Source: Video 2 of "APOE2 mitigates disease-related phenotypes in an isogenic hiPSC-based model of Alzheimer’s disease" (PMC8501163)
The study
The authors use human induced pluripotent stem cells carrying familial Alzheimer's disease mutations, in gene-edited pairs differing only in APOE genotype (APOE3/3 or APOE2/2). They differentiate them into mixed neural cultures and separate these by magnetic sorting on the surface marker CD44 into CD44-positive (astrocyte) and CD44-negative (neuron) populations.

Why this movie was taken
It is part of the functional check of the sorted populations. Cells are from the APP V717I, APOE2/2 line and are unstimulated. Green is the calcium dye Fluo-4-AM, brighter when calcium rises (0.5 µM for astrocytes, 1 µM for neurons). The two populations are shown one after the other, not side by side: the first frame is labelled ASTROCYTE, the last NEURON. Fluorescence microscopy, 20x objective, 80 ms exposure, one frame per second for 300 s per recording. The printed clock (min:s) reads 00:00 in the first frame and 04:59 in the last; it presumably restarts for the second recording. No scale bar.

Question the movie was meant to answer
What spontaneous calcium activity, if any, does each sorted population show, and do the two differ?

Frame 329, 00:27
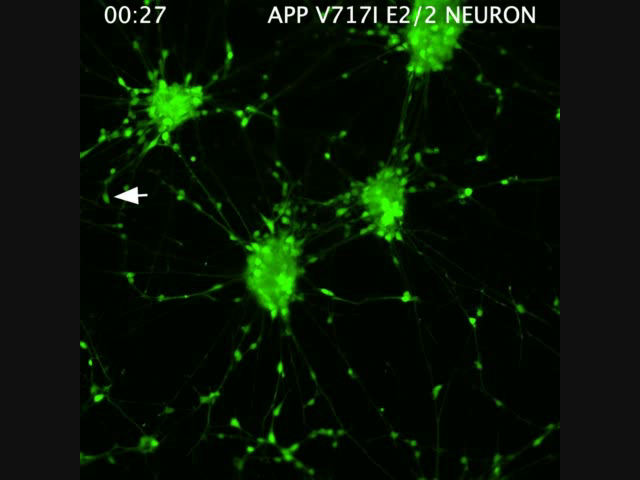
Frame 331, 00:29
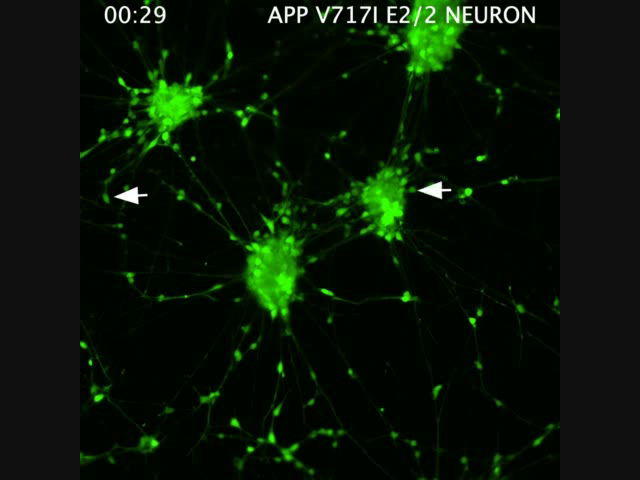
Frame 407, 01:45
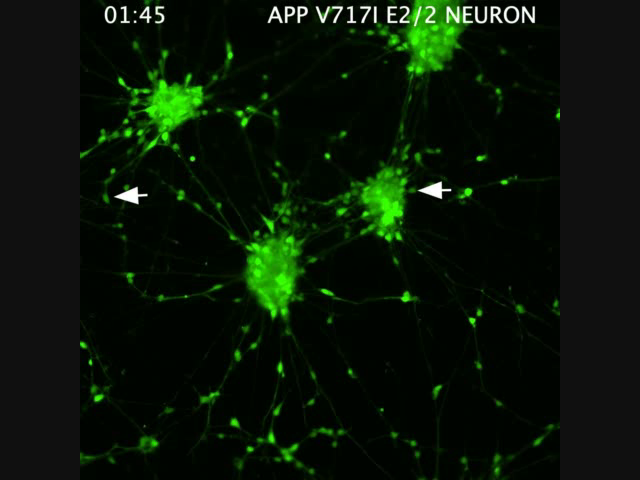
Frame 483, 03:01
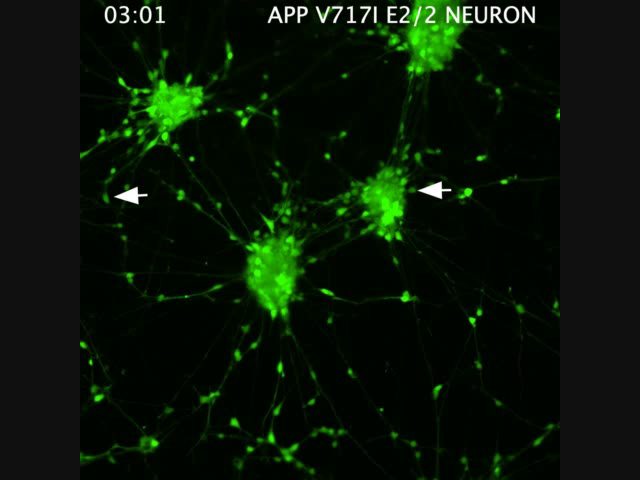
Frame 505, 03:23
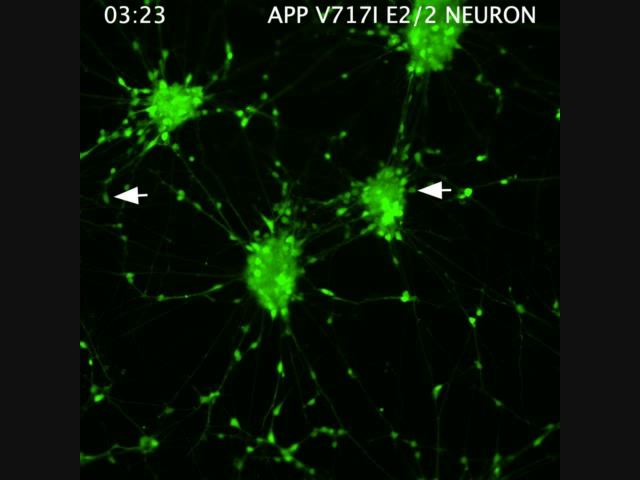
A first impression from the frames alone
One long neurite keeps a nearly clock-like slow beat that gradually lengthens. Logged brightenings near 00:15, 00:37, 01:01, 01:27, 01:49, 02:13, 02:41, 03:07, 03:35, 04:01 and 04:29 give ten intervals of only 22 to 28 s, much tighter than the arrowed neuron's 16 to 36 s. The first five average about 24 s and the last five about 27 s. Separated stretches brighten together within the sampling. Inference: a pacemaker-like cell fires bursts that invade the whole axon, with the period set by slow recovery such as calcium-activated potassium current, pump current or store refilling; cooling, dye buffering or light exposure could cause the slowing. Its soma has not been identified.

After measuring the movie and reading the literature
One long nerve fibre flashes at regular intervals
In one film of human stem-cell-derived neurons, a single thin nerve fibre crossing the whole view lit up with calcium twelve times in five minutes, about every 26 seconds and unusually evenly, while its measurable neighbours matched its timing no more often than chance.

What decides the cause cannot be tested here: the cell body is out of view, nothing was blocked, and only a compressed film is available. Two of my own tests also narrowed the finding. First, choosing the most regular of many sites matters: if the cell fires at random after a recovery time of 14 s or more, a trace this even among 33 others is not surprising (p=0.13 at 14 s, 0.49 at 16 s). Second, an apparent link to the arrowed neuron, which followed five events by 4-6 s, disappears when that neuron's own rhythm is kept in the control (p=0.24-0.33).

What remains is well seen, in one fibre of one field. Averaging the brightness change at the reader's times leaves an almost blank field crossed by one line from edge to edge. Twelve events, tested in seven stretches of the fibre, give a rise in 83 of 84 cases. There is no consistent delay at 2-s sampling. Among 52 other active sites, 2 follow the fibre's timing, as chance predicts.

Compression was the main worry, because the file refreshes every 12 s. Five of twelve rises are mostly at a refresh and seven mostly between refreshes; random times with the same refresh phase never gave the observed step in 5000 draws. The beat is real, but event durations are not usable.

Intervals run from 22 to 32 s, mean 26 s, coefficient of variation 0.17. Of 37 filtered sites in this field the four most even are all on this fibre; the next is at 0.25, and 0 of 141 sites in five other movies reach that. One dim site had an equally low value before filtering. The lengthening of the interval is suggestive and is lost when timing error is included.

The best reading is that bursts of spikes from one neuron, or a tight bundle, invade the whole axon. Whether the timing is intrinsic, comes from input outside the view, or is encouraged by the dye, as fluo-4 does in another brain region, is untested.

The paper plots one neuron per line in Fig. 3E, and the trace matches the arrowed cell. Supplementary Fig. S6 shows only staining. Nearest known: human NT2 neurons with sporadic activity travelling along processes, and slow rhythmic bursting in brain slices. Nine searches found no report of this exact pattern. It is a tidy example of a known kind, and says nothing about APOE or Alzheimer's disease.

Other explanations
1. Codec artefact: for, 5 of 12 rises are mostly at keyframes and falls snap to them; against, 7 of 12 rises are mostly between keyframes, they follow one fibre in 83 of 84 tests, and the phase-matched control fails to reproduce the step. About 0.02 for the beat; large for event shape.
2. Irregular firing with a long recovery time, picked because it looked most regular: a check cannot exclude it for dead times of 14 s or more. About 0.35.
3. Rhythmic input from another or off-field cell: soma unseen. The arrowed neuron fired 4-6 s after five consecutive events (shuffle p=0.003), but a shift control that keeps its own rhythm gives p=0.24-0.33, and moving onsets by 2 s cuts the run from 5 to 3. Local coupling is not supported; off-field input about 0.2.
4. Dye-induced bursting, as fluo-4 does in SCN neurons, there irregular (PMC2835761): possible contributor, about 0.3; no dye-free control.
5. Store-driven wave: no lag, but coarse sampling. About 0.08.
6. Cooling or bleaching for the slowing: no net fading of the field; the arrowed neuron does not slow (23.7 to 23.0 s, n=1 cell). The slowing may be chance.
(2-5 overlap.)

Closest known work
Nearest opened: PMC3342170, human NT2 neurons. Same: spontaneous calcium activity in clusters that travels along processes to distant clusters. Differs: neurons sporadic (mean interval 63 s); the regular pacemaker pattern was in astrocytes. Left as new: one evenly timed whole-axon example in an iPSC-derived neuron.
PMC13355658 (opened): VLPO slices, 24 characterised bursting neurons, slow rhythmic bursting with tabulated periods 13.2 and 18.9 s in two clusters; oscillation persists in TTX. Differs: slice electrophysiology, no axon imaging.
PMC2835761 (opened): fluo-4 induces grouped firing with calcium spikes in SCN neurons; intervals irregular.
PMC2910705 (opened): hES-derived neurons, TTX-sensitive calcium oscillations; 5-s sampling, no regular axon in the passages read.
PMC4877528 (opened review): early dissociated cortical cultures fire at irregular intervals; intrinsic pacemakers in developing neocortex left open.
PMC12745381, PMC8395001, PMC3525839: listings only.

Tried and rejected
Keyframe origin of the beat: rejected. Low-CV rhythms in movies 3 and 6: codec steps, 100% keyframe-timed at the 5 sites checked. Pacing of the arrowed neuron: the first test gave p=0.003, withdrawn after the rhythm-preserving control gave p=0.24-0.33. Regularity as proof of a clock: withdrawn after correction for site selection. Second slowing oscillator at x278 y41: too dim and codec-prone, not excluded. Soma: the clearest near-path cell (x364 y230) has another, faster trace; off-path correlations are at most 0.48; one off-path site (x276 y280) locks at p=0.007, about what 52 tests give by chance. Conduction direction: unusable at 2-s sampling. A faint correlated line at upper left was not followed up.

